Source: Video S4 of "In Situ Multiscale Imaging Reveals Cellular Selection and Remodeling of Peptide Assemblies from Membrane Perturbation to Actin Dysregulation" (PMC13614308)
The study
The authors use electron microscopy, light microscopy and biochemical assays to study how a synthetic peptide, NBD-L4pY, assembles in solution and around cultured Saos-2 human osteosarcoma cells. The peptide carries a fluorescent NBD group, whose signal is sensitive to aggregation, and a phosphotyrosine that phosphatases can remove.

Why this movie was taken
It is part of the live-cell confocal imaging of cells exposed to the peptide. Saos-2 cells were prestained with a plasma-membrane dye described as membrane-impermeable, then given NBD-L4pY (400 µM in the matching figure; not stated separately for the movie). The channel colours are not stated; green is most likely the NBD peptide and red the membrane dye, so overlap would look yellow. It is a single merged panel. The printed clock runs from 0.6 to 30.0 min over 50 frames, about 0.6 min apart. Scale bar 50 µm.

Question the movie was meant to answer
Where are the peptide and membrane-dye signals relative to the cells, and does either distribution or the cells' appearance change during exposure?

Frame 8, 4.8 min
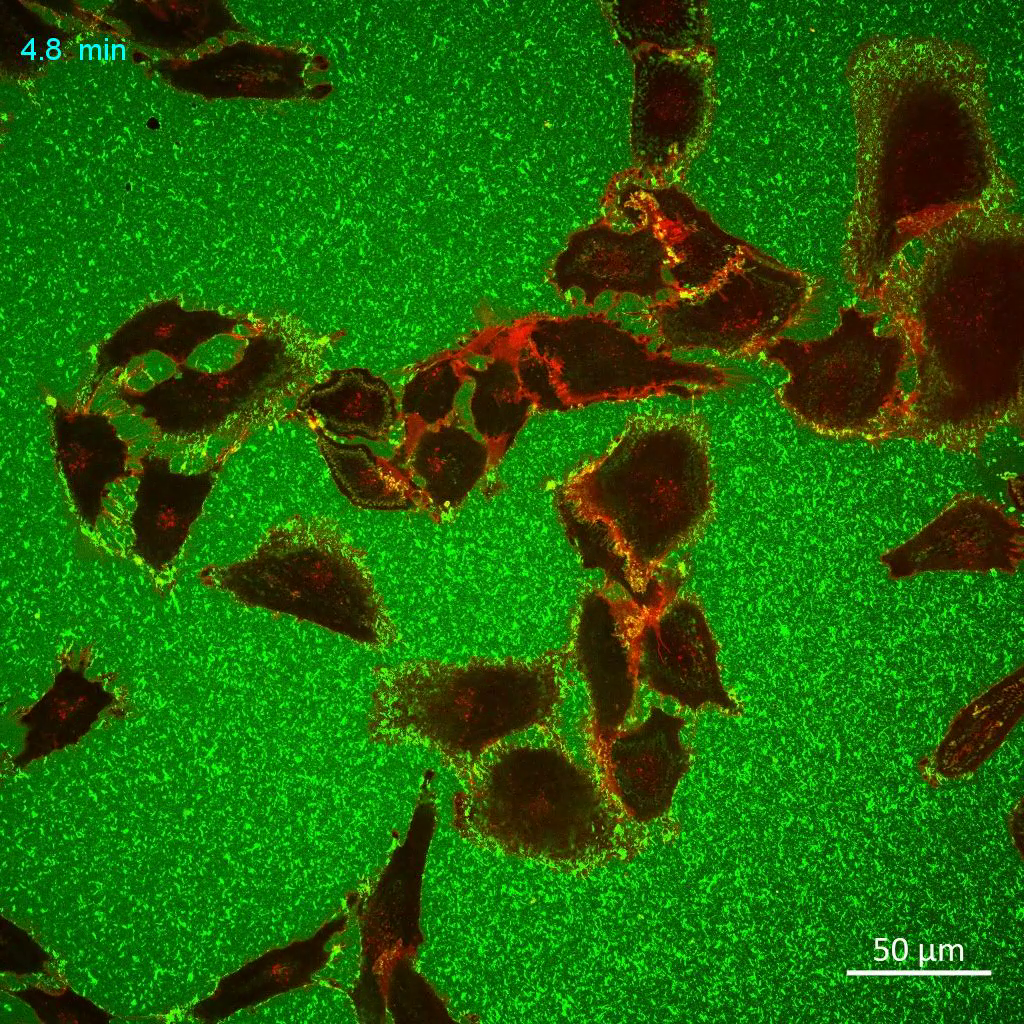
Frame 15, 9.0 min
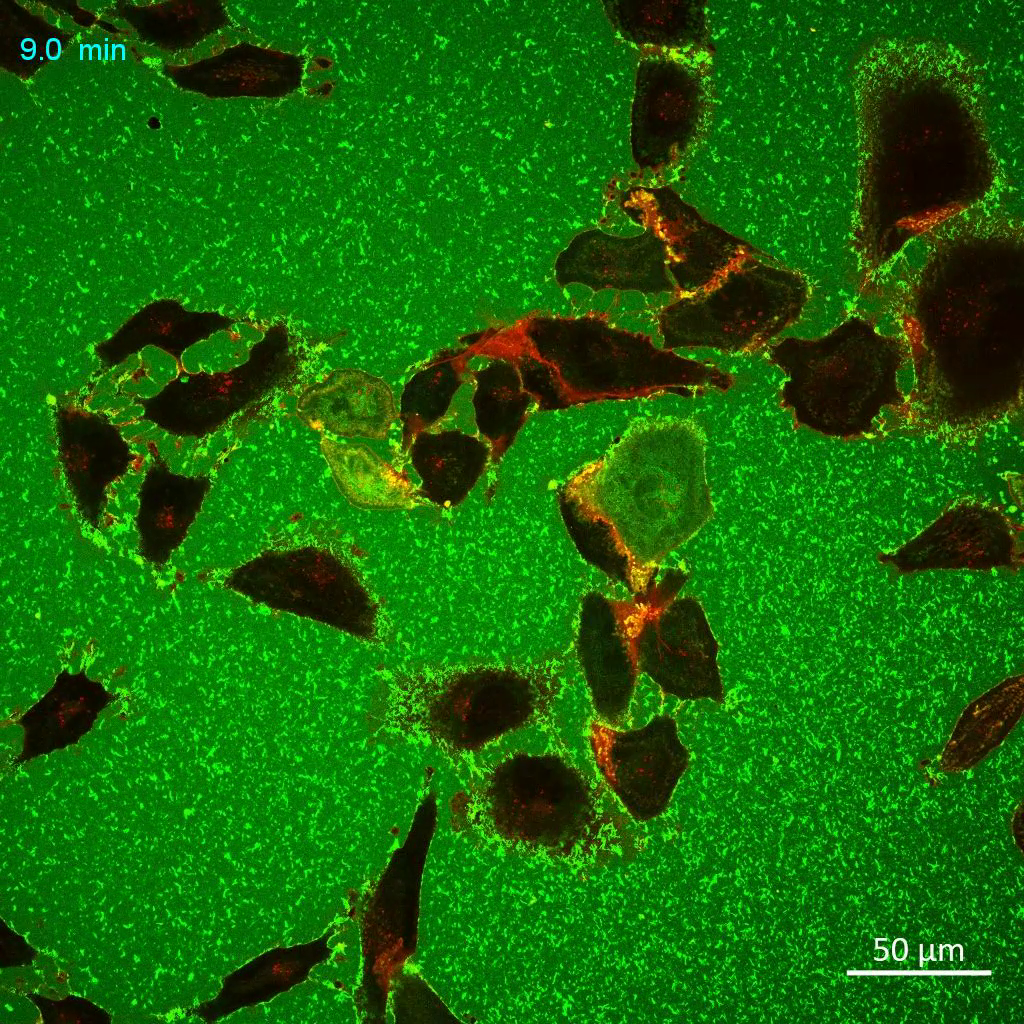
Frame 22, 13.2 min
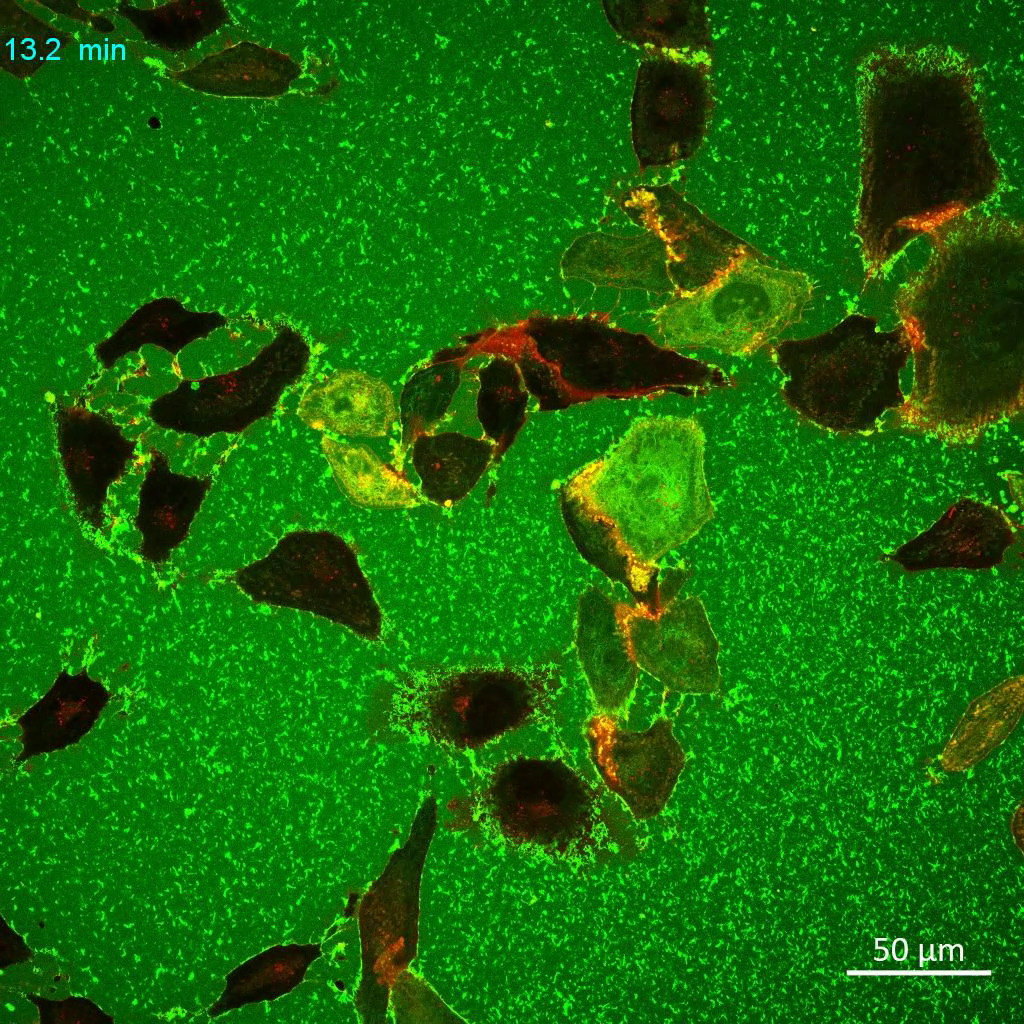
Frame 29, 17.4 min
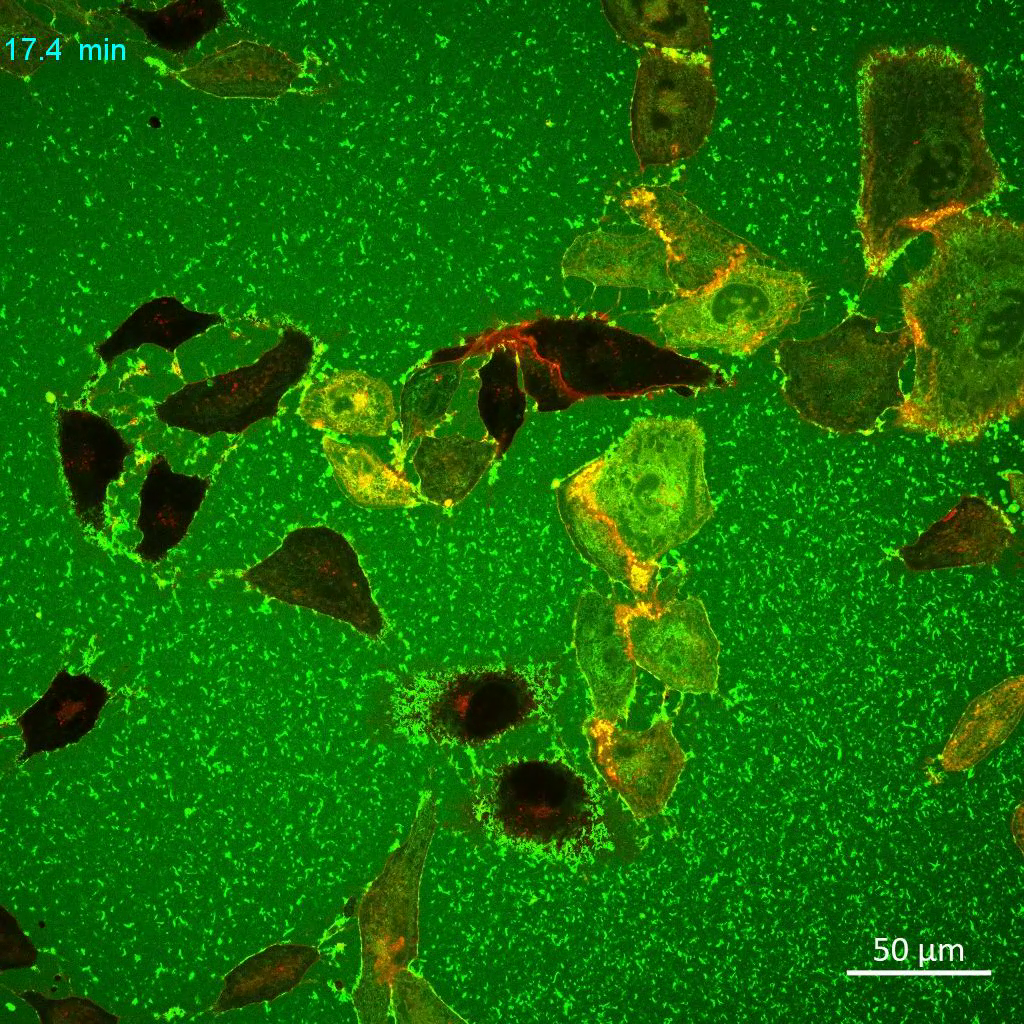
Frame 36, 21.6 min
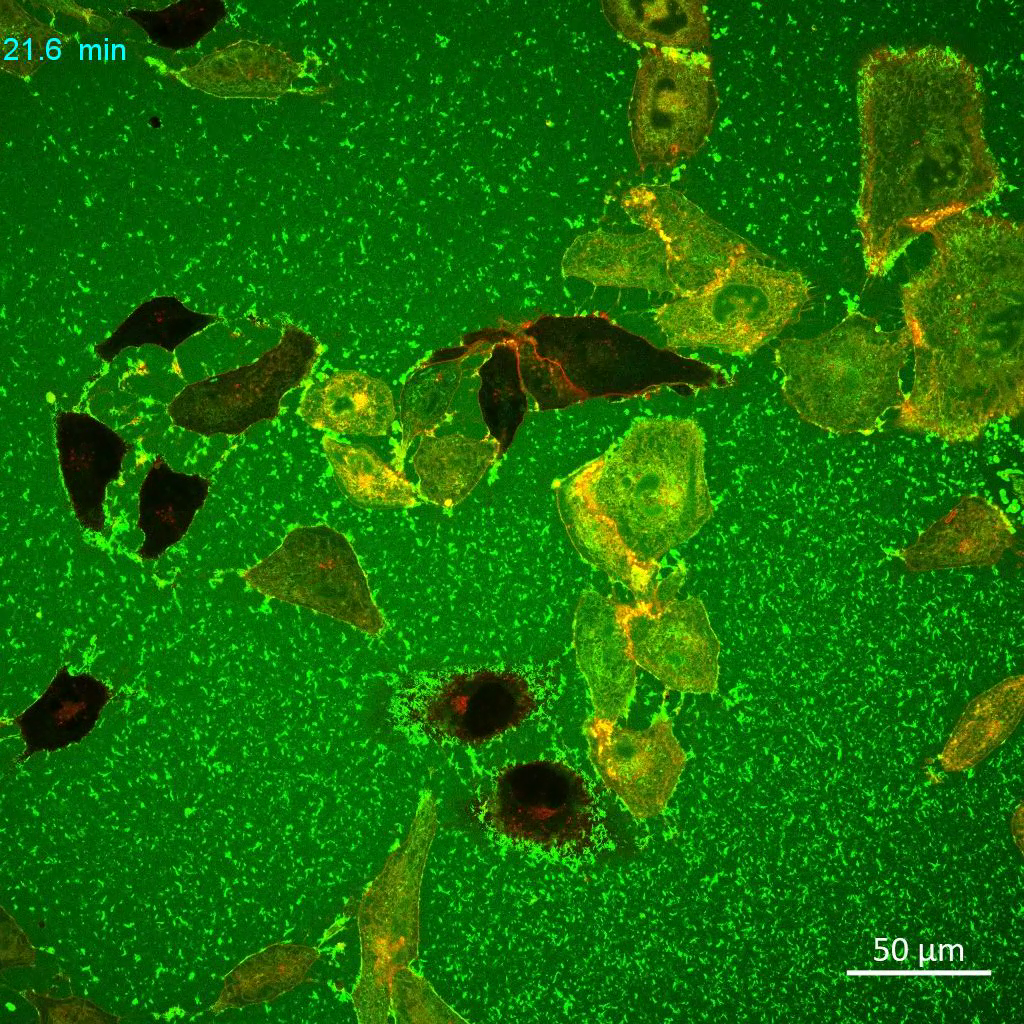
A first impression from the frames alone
Accidental early focus dips suggest the ventral peptide beads really form during exposure. Seen: part of the field briefly shows a deeper plane at 3.6 and 7.8 min, when the fringed cells regain broad dye-bearing footprints. At 7.8 min the triangular cell and the pair show mainly dye there, without the dense bead rows and marginal bands seen at 25.8-28.2 min, when the fringed footprints look similar again. My earlier note said growth and exposure could not be separated; these dips give a rough early basal reference favouring real build-up. Inference: peptide penetrates beneath cells and assembles there, or enters the cortex after leakage. The planes may still not match exactly.

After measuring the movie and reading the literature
Peptide beads build up, mostly already reported
The early "focus dips" occur only in the red (membrane dye) part of the scan, so they cannot show that peptide was absent, but other frames and the paper's own early images indicate that the peptide beads do form during exposure.

Untested first: no z-stack or TIRF series exists, so depth in this movie is matched only by proxy, and neither the entry route nor the cause of the red steps can be tested.

The conclusion that peptide beads form during exposure is probably right, but the argument offered for it fails. The first reader took frames 6 and 13 as brief views of the cell undersides showing dye without peptide. In 2 of 2 of these frames the red channel jumps at a single scan row, by 15.1 and 12.1 grey levels, while green changes by -0.1 and +1.7. The peptide channel was not sampled in the dip. In frame 6 the triangular cell even lies above the step.

Another comparison is possible. By footprint and medium texture, green frames 6-7 resemble frames 43-44. Between frames 7 and 43 the triangle goes from 10 to 59 bead peaks and the pair from 12 to 21 and 1 to 13, while the fringed-cell control stays at 2 and 3. Over the whole field, 23 of 40 regions pass a test that also demands more texture than in flooded, shallower frame 36. The evidence is not one-sided. Texture relative to cell brightness rises in only 8 of 40 regions, and 12 of 40 have fewer peaks than in frame 36. The upper pair cell fails the strict test. Faint bands are already visible at 3.6-4.8 min. Alone, Video S4 makes growth likely (about 0.7), not certain.

The paper's other material carries the claim. In Video S6, 3 of 3 cell boxes start with 4-14 peaks and reach 81-106 by 4 min. In 3 of 4 sampled interiors the cytosol had not brightened by then, so visible flooding need not come first in those cells. In Video S7, 3 of 3 boxes rise over 30 min, more slowly, with none in the medium. Figure S7 shows a marginal band forming within minutes; Figures S12-S14 show marginal puncta at 5-15 min and Figure S9 shows rows at 30 min. The text reports a cortical rim, assemblies between stress fibres and basal overlap with profilin. Video S6 has its own image break at 9.5 min, so its later counts were left out.

Flooding is not a strict condition in Video S4 either: 4 of 7 unflooded regions hold some beads and 3 do not. Beads carry relatively more red than medium aggregates in the two cells measured, but this is true from frame 7 and may be dye binding or spectral overlap.

Verdict: formation is real and already in the source paper (PMC13614308). What remains is a technical caution: Video S4 changes plane, and its early dips are confined to the red scan.

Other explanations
(1) Pure focus effect, beads present throughout: 0.05 overall, about 0.25 for Video S4 on its own. For: appearance coincides with descending focus in frames 36-47; relative contrast does not rise in 32 of 40 regions. Against: frames 6-7 match 43-44 by proxy with fewer peaks; frames 48-50 are shallower but the measure stays high (sd over 1.5x frame 7 in 38 of 40 regions at frame 49, though flooding contributes); S6 and S7 begin nearly bead-free.
(2) Frames 6 and 13 as whole-image basal references: rejected, 0 of 2 have a matching green step.
(3) Laser or detector jump rather than focus for the red step: about 0.15. For: red only, sharp row. Against: added light lies mainly over cells (about +30-35, under 10 over medium) and fades within the frame. Either way the step says nothing about peptide.
(4) Beads require prior flooding: about 0.15. For: 3 of 7 unflooded S4 regions lack beads, including both fringed cells. Against: 4 of 7 unflooded regions (in the left cluster and top left) have over 2 peaks per 1000 px, and the S6 order in 3 of 4 interiors.
(5) Extra red in beads is spectral bleed-through or dye binding to peptide: unresolved; single-colour controls are missing.

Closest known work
PMC13614308 (source; passages opened) is the nearest: same peptide, cells, marginal rim, rows between stress fibres, time course and basal overlap. Left as new: only the technical note that Video S4 changes plane and has red-only scan steps, plus rough depth matching. PMC13067268 (passages opened): another phosphopeptide on Saos-2 cells, ALP-dependent filaments at the membrane at 2 min and intracellular puncta at 30 min; no marginal bead rows in the passages read. PMC13013439 (passages opened): phosphatase on vesicles makes peptide fibres around the membrane with transient permeability; cell-free.

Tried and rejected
Frame 13 as a green depth match (shallower, red-only step). Loose polygons (cell edges inflated the measure). Raw peak-density rise, 40 of 40, as proof (also rises in bead-free controls). Sd divided by mean: does not support growth (8 of 40). A multiplicative gain for the red step (dim cell area doubles, brightest rise about 20%). Dating onset from frames 36-38 (focus moves then). Comparing S6 before and after 9.5 min (image discontinuity). Five literature searches found no closer paper.

